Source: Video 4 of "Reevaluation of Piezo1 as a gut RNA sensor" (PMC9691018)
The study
The authors use calcium imaging and electrophysiology in cultured cell lines to test an earlier report that RNA from the gut microbiome acts on the ion channel Piezo1. They apply synthetic RNAs, mouse fecal extracts and extracts of mouse food.

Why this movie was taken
It tests the food alone, without host or microbial material. Chow pellets (autoclaved) were crushed, dissolved in Ringer's solution and filtered, then applied at 5 mg/mL; 10 µM ionomycin, a calcium ionophore used as the control for maximal calcium influx, is added afterwards. The cells are HEK293 expressing the calcium sensor GCaMP6s (shown in grey, brighter when calcium rises); whether they were also transfected with Piezo1 is not stated. Single panel, widefield, 10x objective. Solutions are pipetted in during recording, and the extracts are themselves autofluorescent, so background may shift. About 5 min in total; 1 s of video is about 30 s of real time. A label names ionomycin; no clock is visible in the first or last frame. Scale bar 50 µm as printed.

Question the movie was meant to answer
Does calcium change in HEK293 cells exposed to dietary extract, and if so, in which cells and when, compared with ionomycin?

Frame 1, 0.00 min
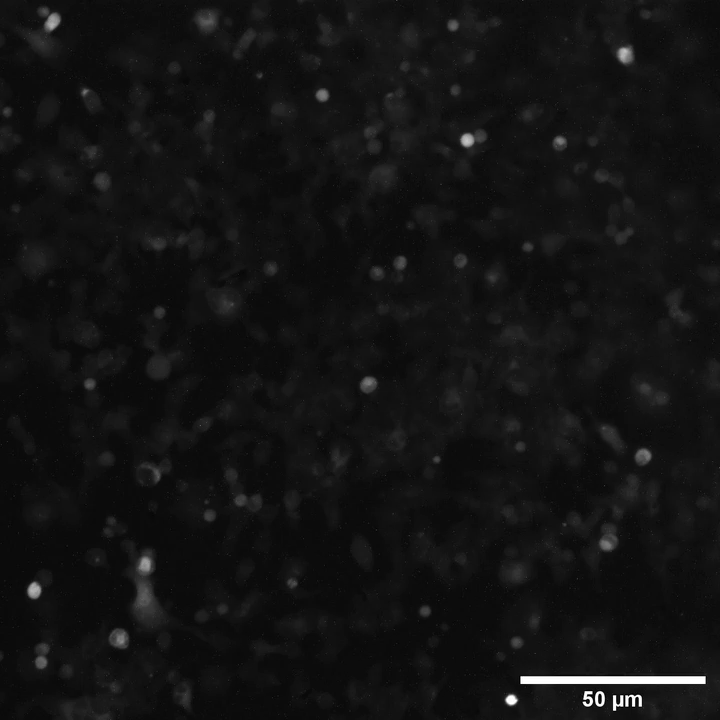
These HEK293 cells keep cytosolic calcium near 100 nM, about ten-thousand-fold below the bath, using plasma-membrane and ER pumps. Calcium can rise through plasma-membrane channels, possibly including Piezo1 if it was transfected, or by release from ER stores when Gq-coupled receptors generate IP3; in other work HEK293 cells carry native Gq-coupled muscarinic receptors (PMC13577693) and HEK293T cells raise calcium when given ATP (PMC5138832). GCaMP6s reports either route: calcium-bound calmodulin folds onto its M13 peptide and the fluorophore brightens, within a second or so and with slower decay. The experiment asks whether soluble chow components alone trigger such a rise. Ionomycin, which carries calcium across membranes without needing channels or receptors, will then show which cells can report.

At present the population looks to be at rest: most of the layer is barely above background, as expected for calcium-free GCaMP6s, with only faint outlines of spread cells. Scattered small, round cells are brighter. These are probably detached or dying cells with calcium already raised, or cells expressing a lot of sensor; one frame cannot separate these. Very few are near the display limit, so most could still report a rise. The dim, spread cells are nevertheless the ones to watch, because they are the attached, healthy majority. Nothing indicates that extract has arrived yet.

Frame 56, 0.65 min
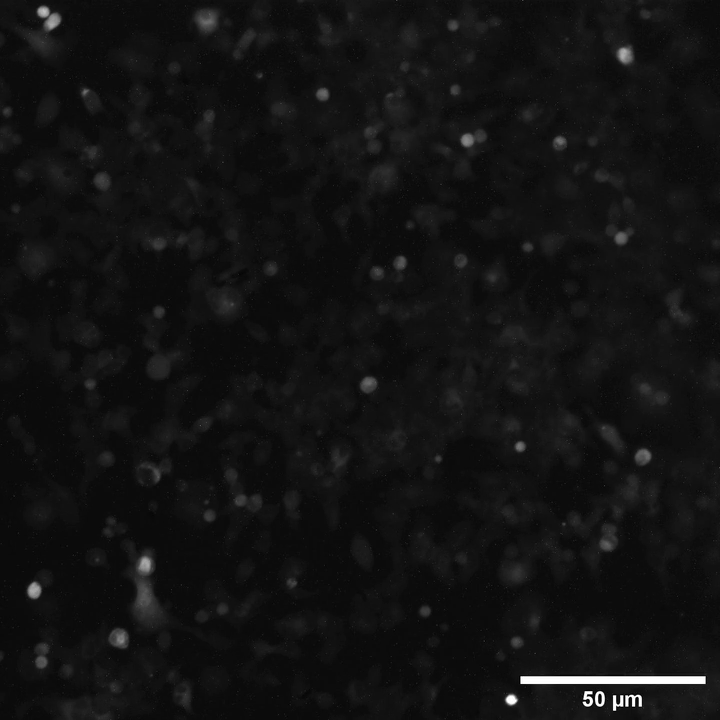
The population remains at rest, while a few cells change calcium independently. The spread cells stay as dim as before and the background has not lifted, so nothing yet indicates that extract has arrived or triggered a shared response. Three small, round cells brighten. One in a small cluster climbs gradually from about 0.25 min and another, in the lower right, from about 0.35 min; a third, beside an already bright pair, jumps abruptly at about 0.45 min and is already starting to fade by 0.65 min. GCaMP6s responds within about a second, so the gradual climbs probably reflect calcium itself accumulating over many seconds, through slow entry or store release outpacing the pumps, whereas the abrupt one looks like a discrete release or entry event followed by pumping. Their scatter and different start times suggest spontaneous activity or leaky membranes in poorly attached cells, though early local stimulation cannot be excluded.

One of the brightest round cells meanwhile loses about a third of its signal while most other bright cells change much less, so uniform bleaching is unlikely; its calcium is probably falling. At least some round cells therefore still have changing calcium.

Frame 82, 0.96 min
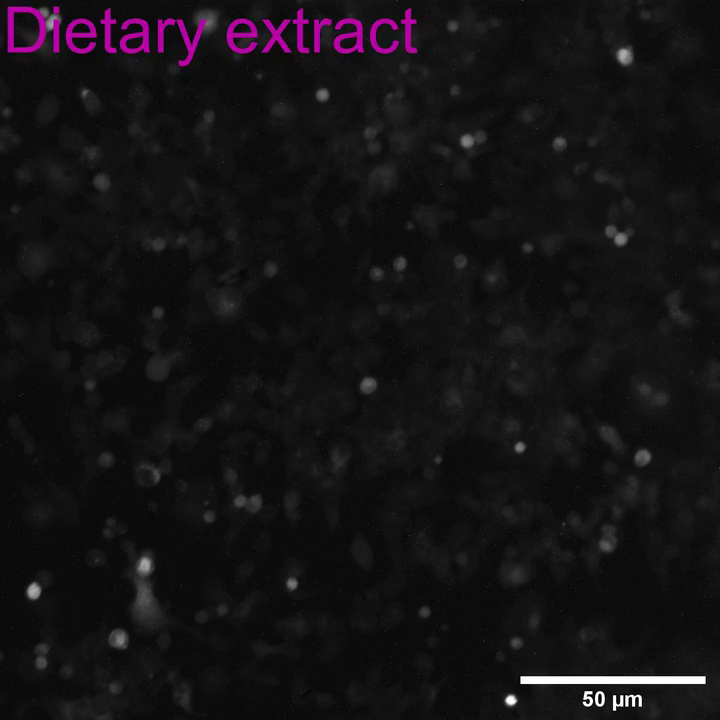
The dietary extract is now marked as added, but the population has not yet responded: the spread cells stay dim, and no shared rise in GCaMP6s crosses the layer. Because the label appears only at 0.96 min, the earlier rises now look like baseline activity rather than responses to food, which makes the early stimulation left open before less likely.

Two more round cells raise their calcium at about 0.91 min, just before the label. One is an isolated cell that had been faint; the other touches an already bright cell in a small cluster. Their rise is quicker than the earlier gradual climb, so calcium probably entered or left stores faster than the pumps could clear it. Contact with a bright neighbour could mean local ATP signalling, but one pair cannot show that. If pipetting slightly preceded the label, flow or first extract contact could also contribute. A real extract effect should exceed this sporadic background.

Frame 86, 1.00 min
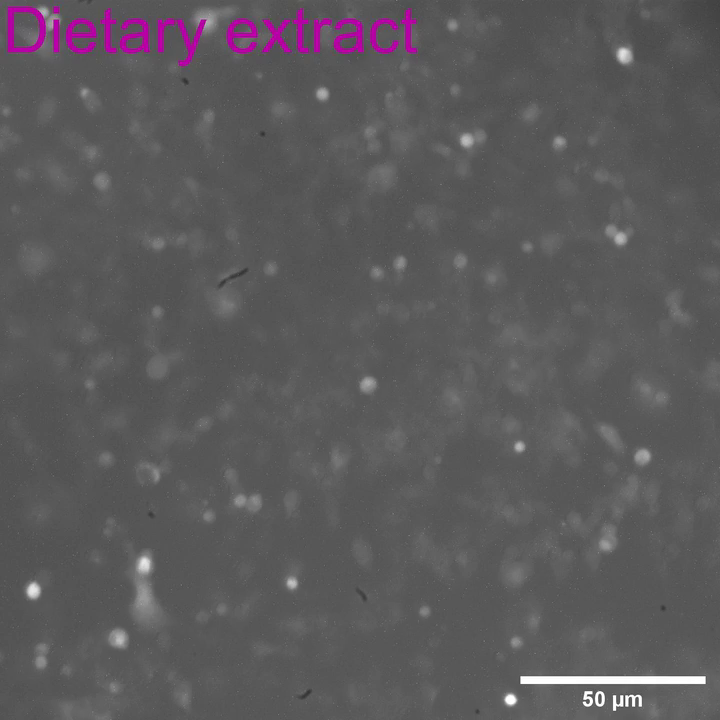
The extract has now reached the cells, but they show no clear calcium response within these roughly two seconds. The whole field brightens at once, including the gaps between cells, and opaque specks now stand out as silhouettes against a glowing bath. Light from outside the cells explains this: the extract itself fluoresces, probably from plant pigments, flavins or other chow compounds. A GCaMP6s response would be confined to cells and would raise them above the gaps beside them. Instead, the spread cells keep about the same small excess over their surroundings, and the same round cells remain brightest, with no obvious new responders.

This abrupt arrival makes extract contact an unlikely cause of the rises at 0.91 min, though pipetting flow remains possible. A calcium response could still follow: receptor-driven store release can take several seconds, and small rises in dim cells are now harder to see. Each cell must therefore be judged against its local background.

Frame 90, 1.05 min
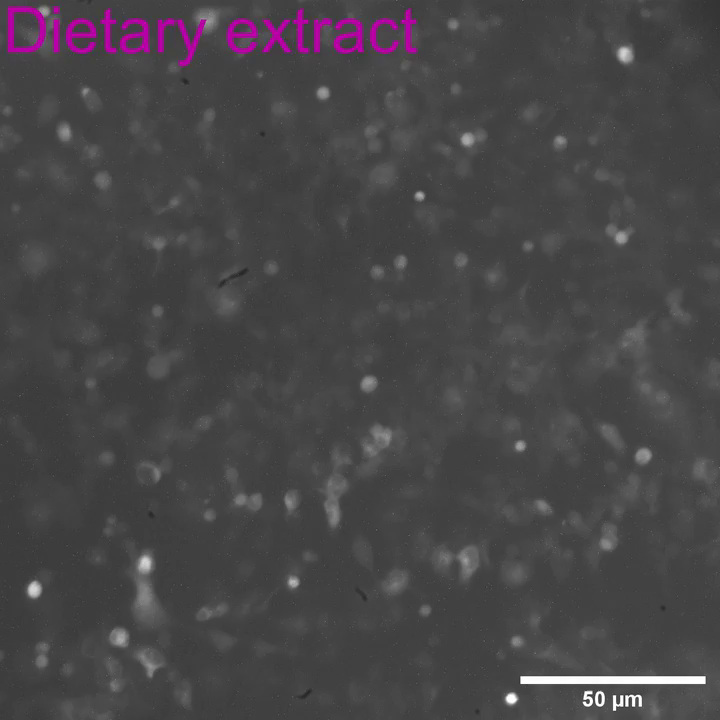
Spread HEK293 cells now raise their calcium, giving the first response in the dim, attached cells that matter most. Within about three seconds of the extract's arrival, single cells and small groups that were barely visible brighten, while the gaps between them darken. Extract fluorescence cannot explain opposite changes in cells and bath, so GCaMP6s is reporting calcium. Each displayed image carries over about half of the previous one, so the bath glow has really fallen further than it looks: a concentrated pulse of extract passed over the cells within a few seconds and then dispersed to a much lower level.

The responders are scattered, several times more of them in the lower half of the field, and most other cells stay dim. Cells may differ in receptor or sensor level, or in when the extract reached them. Some responders touch, so ATP passing between neighbours could contribute, but distant cells brighten too and no wave is visible.

The few-second delay fits Gq-coupled store release, perhaps triggered by nucleotides in the chow, but also channel entry. Pipetting flow could activate mechanosensitive channels, so timing alone does not implicate Piezo1. Most of the already bright round cells show no comparable rise.

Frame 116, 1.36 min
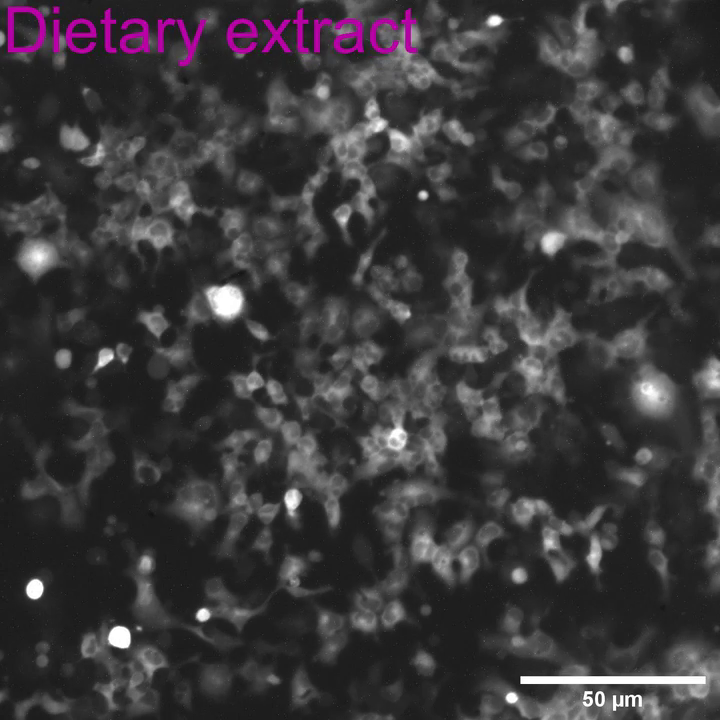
Most of the visible attached HEK293 cells now raise cytosolic calcium, turning the scattered first response into a population one before ionomycin is labelled. About a third of the sheet is bright by 1.16 min, neighbours in other patches bring this to about 60% by 1.31 min, and recruitment then slows. GCaMP6s outlines cytoplasm around darker nuclei, while the gaps stay dark, so the signal comes from cells rather than extract fluorescence.

Early responders remain bright for 10 to 15 seconds. GCaMP6s decays slowly, but continuing rises suggest sustained calcium supply, perhaps store release followed by store-operated entry. A brief pipetting pulse alone now fits less well. Patchy recruitment without a clear front could reflect uneven mixing, differing sensitivity or local ATP signalling. Soluble chow components probably act on native receptors, but the movie does not identify them or implicate Piezo1.

The small round cells are split: many still change little, but roughly three in ten brighten by half or more, including one near the lower left that rises sharply by 1.31 min. Being round and bright therefore does not preclude a response.

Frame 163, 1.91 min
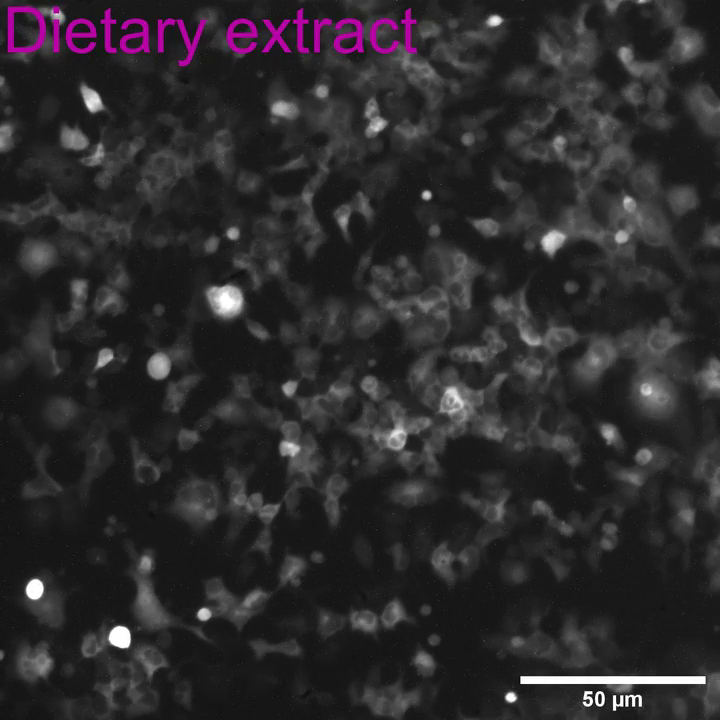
The HEK293 cells are now clearing calcium from the cytosol, so the population response to the extract proves transient. Attached cells reach a plateau near 1.5 min and hold it until about 1.6 min, then most fade together, and by 1.91 min about half of the rise has gone. That is slower than GCaMP6s itself decays, so calcium is probably falling gradually as the plasma-membrane and ER pumps outpace a weakening supply. No washout is marked, but the glow in the gaps is also falling, so the extract may be dispersing; part of that fall is less scattered light from the dimming cells. Receptor desensitization, emptied stores or breakdown of extracellular nucleotides could equally explain the decline.

Bleaching cannot be the main cause, because other cells rise meanwhile. A spindle-shaped cell at the upper left and a round cell left of centre brighten by about 1.63 min and stay bright, while a small central cluster flares only between 1.82 and 1.91 min, as its neighbours dim. These late rises may reflect slower activation, repeated store release or ATP from neighbours. The transient shape fits Gq signalling but does not exclude channel entry. Many cells remain above their starting level.

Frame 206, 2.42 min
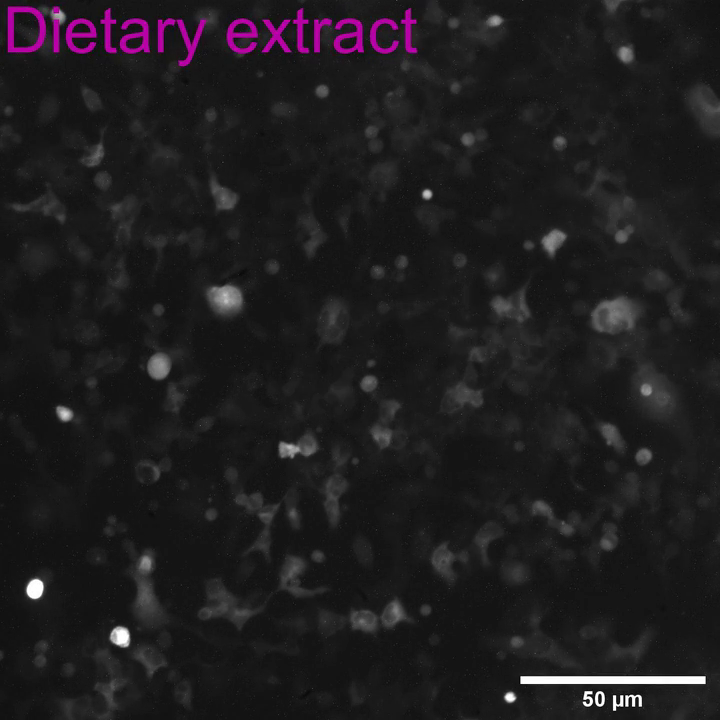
The HEK293 population has now cleared most of its extract-evoked calcium. The attached sheet falls fastest between about 1.85 and 2.1 min and then slows, so that about four-fifths of the rise is gone by 2.17 min and about nine-tenths by 2.42 min, leaving most spread cells close to their dim starting level. Many small round cells change little meanwhile, so bleaching or lost focus cannot explain the fall. Recovery shows that pumping capacity survives and argues against widespread membrane damage by the extract; desensitization, store depletion, ligand breakdown and dispersal of the extract remain possible causes, since the glow in the gaps is still sinking.

Individual cells still fire against this decline. A large cell at the right brightens by 2.17 min and stays bright, a round cell at the left appears by 2.08 min, and a cell in the centre-right patch peaks around 2.08 to 2.17 min, then fades. This scatter suggests local store release or residual stimulation, though spontaneous activity was present before the extract. The earlier spindle-shaped cell and central cluster have now faded too, so their late rises were also transient.

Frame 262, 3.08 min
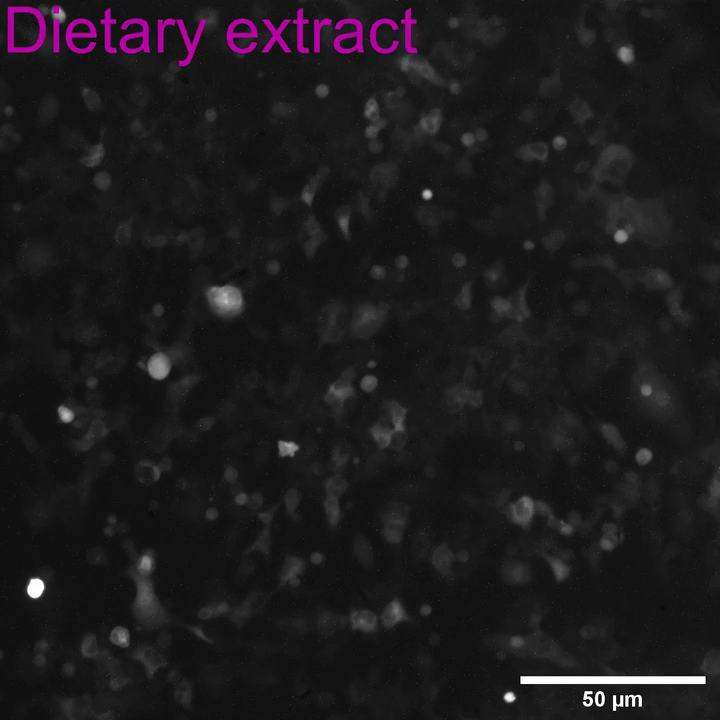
The HEK293 layer has moved from a shared response to asynchronous calcium transients: different attached cells switch on as others recover, while overall calcium stays low. The large cell at the right fades steadily and is almost gone by about 2.85 min, and the angular cell above it follows by 2.97 min. Near the centre, an elongated cell rises at 2.64 min, peaks around 2.75 to 2.85 min and fades by 2.97 min, just as a cell in the adjoining group brightens. A cell at the lower right switches on by 2.97 min, and several in the upper field also join.

Before the extract, obvious changes were confined to a few round cells, so this activity in spread cells favours residual stimulation over spontaneous firing. Probably, low IP3 intermittently releases calcium from refilled stores. The central sequence could reflect ATP or gap-junction signalling, but there is no spreading wave. Intermittent channel entry remains possible.

A very bright round cell at the lower left also dims sharply, so its high calcium was reversible.

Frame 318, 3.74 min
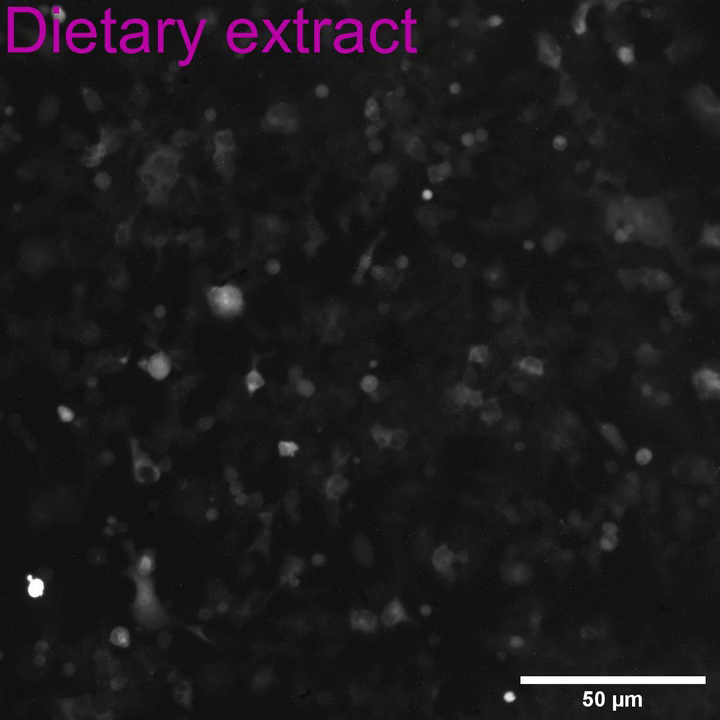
The HEK293 layer keeps firing asynchronous calcium transients nearly three minutes after the extract arrived. Activity passes among different attached cells while average calcium stays low. In the central group, one cell rises abruptly between about 3.28 and 3.41 min, its GCaMP6s outlining a dark nucleus, and has mostly recovered by 3.63 min. A separate cell farther below and to its right rises just as quickly from about 3.5 min, peaks near 3.63 min and then fades, while one below and to the left climbs from about 3.55 min and holds.

This quick rise and recovery over 10 to 20 seconds suggests brief store release followed by pumping, probably driven by lingering agonist, though intermittent channel entry would look similar. In the centre-right patch, one cell peaks at about 3.6 min and is fading as a nearby cell rises. Left of centre, two touching round cells rise in succession. Local ATP or gap-junction signalling is plausible there, but most active cells are not in contact, so chance overlap cannot be excluded.

The brightest round cell, at the lower left, gains a small bud by 3.51 min, perhaps a membrane bleb on a dying cell or an attached fragment.

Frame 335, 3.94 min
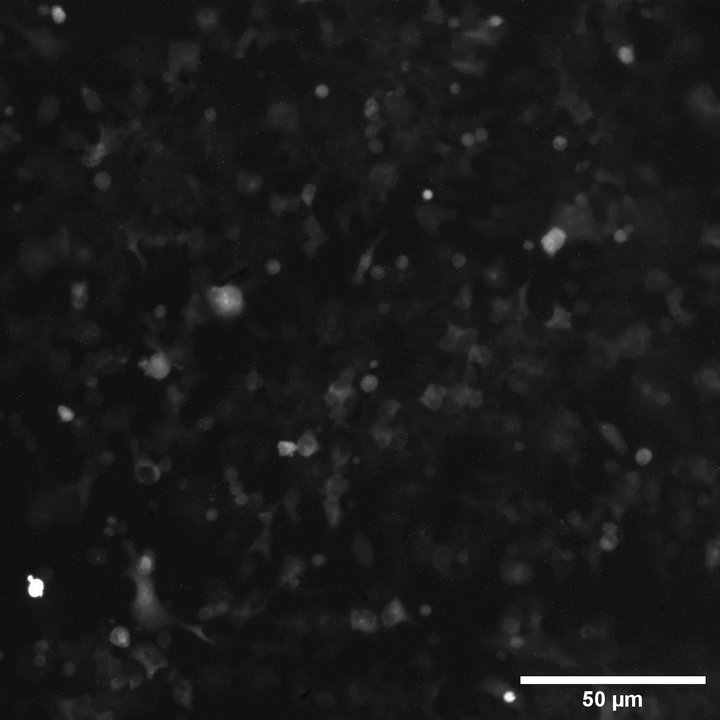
The HEK293 cells still fire asynchronously, some switching on while others recover. The extract label is gone by 3.81 min, but the bath shows no matching change, so this is not evidence of washout. Nor does it look like ionomycin, which should raise calcium in nearly all cells together.

The strongest event is a repeat. The compact, angular cell in the upper right, which was bright after the extract, faded by 2.97 min and stayed quiet until about 3.7 min, now fires again: it climbs steeply by 3.84 min and then holds. A second transient in a cell that had fully recovered fits IP3-driven release from refilled stores, although repeated channel entry could look the same. A broad cell nearby clears its calcium meanwhile, and the flat area touching the compact cell brightens only from about 3.90 min. That order could reflect ATP or gap-junction signalling, but a star-shaped cell farther below also rises by 3.90 min, so independent firing is equally possible.

Near the centre, one cell recovers by 3.90 min as a cell touching a bright neighbour switches on. Most small round cells stay steady.

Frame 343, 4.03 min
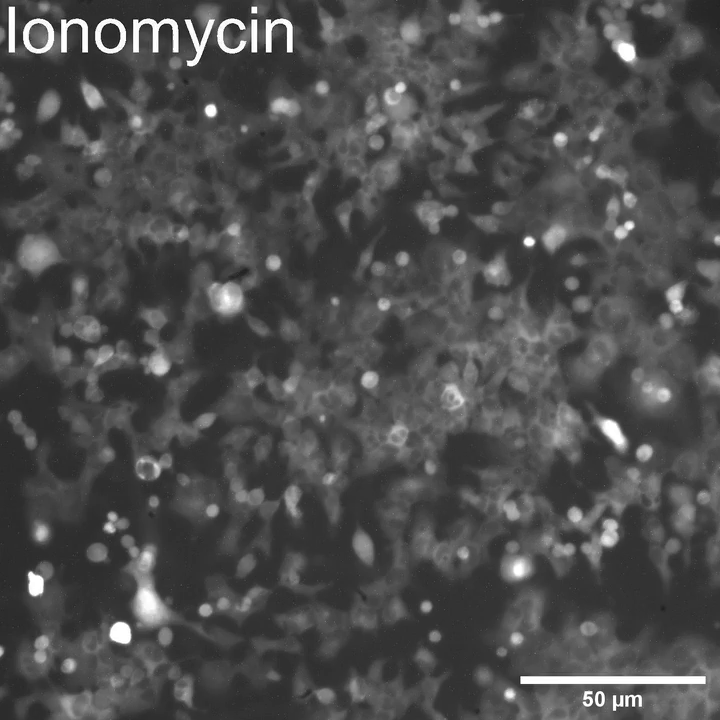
Ionomycin now floods the HEK293 layer with calcium. Nearly every visible attached cell brightens within about three seconds, far more synchronously than the patchy recruitment by the extract. Ionomycin carries calcium across the plasma membrane and out of internal stores, probably overwhelming the pumps, so no receptor or Piezo1 is needed. Even the gaps lift, but GCaMP6s stands out in cell bodies, many around darker nuclei, so bath light cannot explain the rise. At 3.99 min the whole dish shifts and blurs during pipetting, so the dimmer, doubled cells do not mean falling calcium. Each displayed image keeps about half of the one before, so the true rise is about twice what is shown here, which places the attached sheet essentially at its ionomycin level already.

A spindle-shaped cell at the right and a round one at the lower left go from dim to near saturation, showing large reserve. Most of the sheet that now lights up had also risen after the extract. Patches making up about a fifth of it had barely responded, so their cells had working sensor but a weak or absent food response. One bright, angular body of a central pair disappears, probably washed away; its partner's position stays bright.

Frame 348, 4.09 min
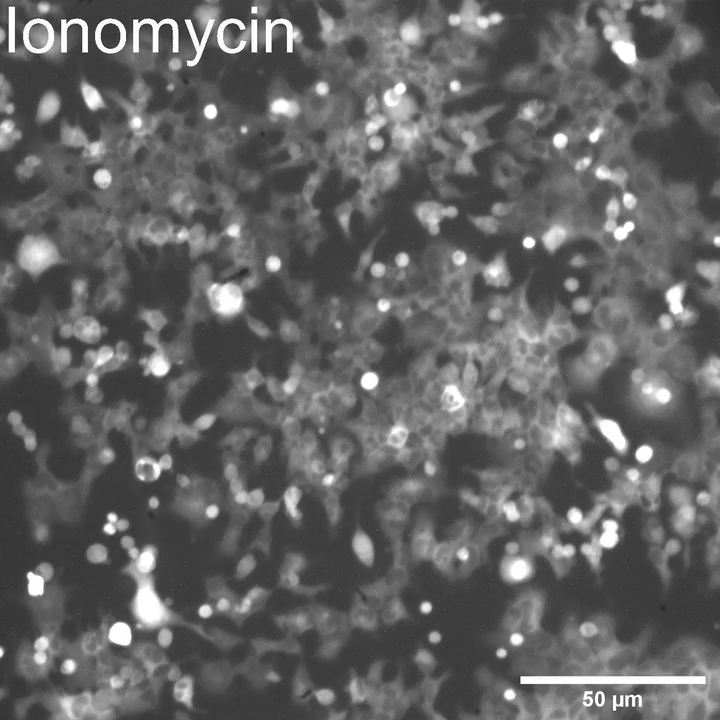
The attached HEK293 sheet stays at the high calcium level ionomycin set in the first seconds. It looks brighter and more even than at 4.03 min, but each image still carries half of the one before, and allowing for this the sheet is already flat. Entry and store release have therefore come close to balance with pumping, or the sensor is close to saturated, within about six seconds. The gaps lift as well, by less than the cells, probably from light scattered and spread by bright cells out of focus. GCaMP6s still marks cytoplasm around darker nuclei.

The real further gains are in small round cells, which reach their high level a few seconds after the sheet. One near the centre, one in the upper left and one just below the bright spindle-shaped cell go from moderate to near display saturation. Their rise suggests they kept a calcium gradient and fairly intact membranes, so where round cells responded weakly to extract, poor receptor coupling or poor stores are more likely than a lack of sensor. Why they lag is uncertain; ionophore may take longer to reach or load these cells.

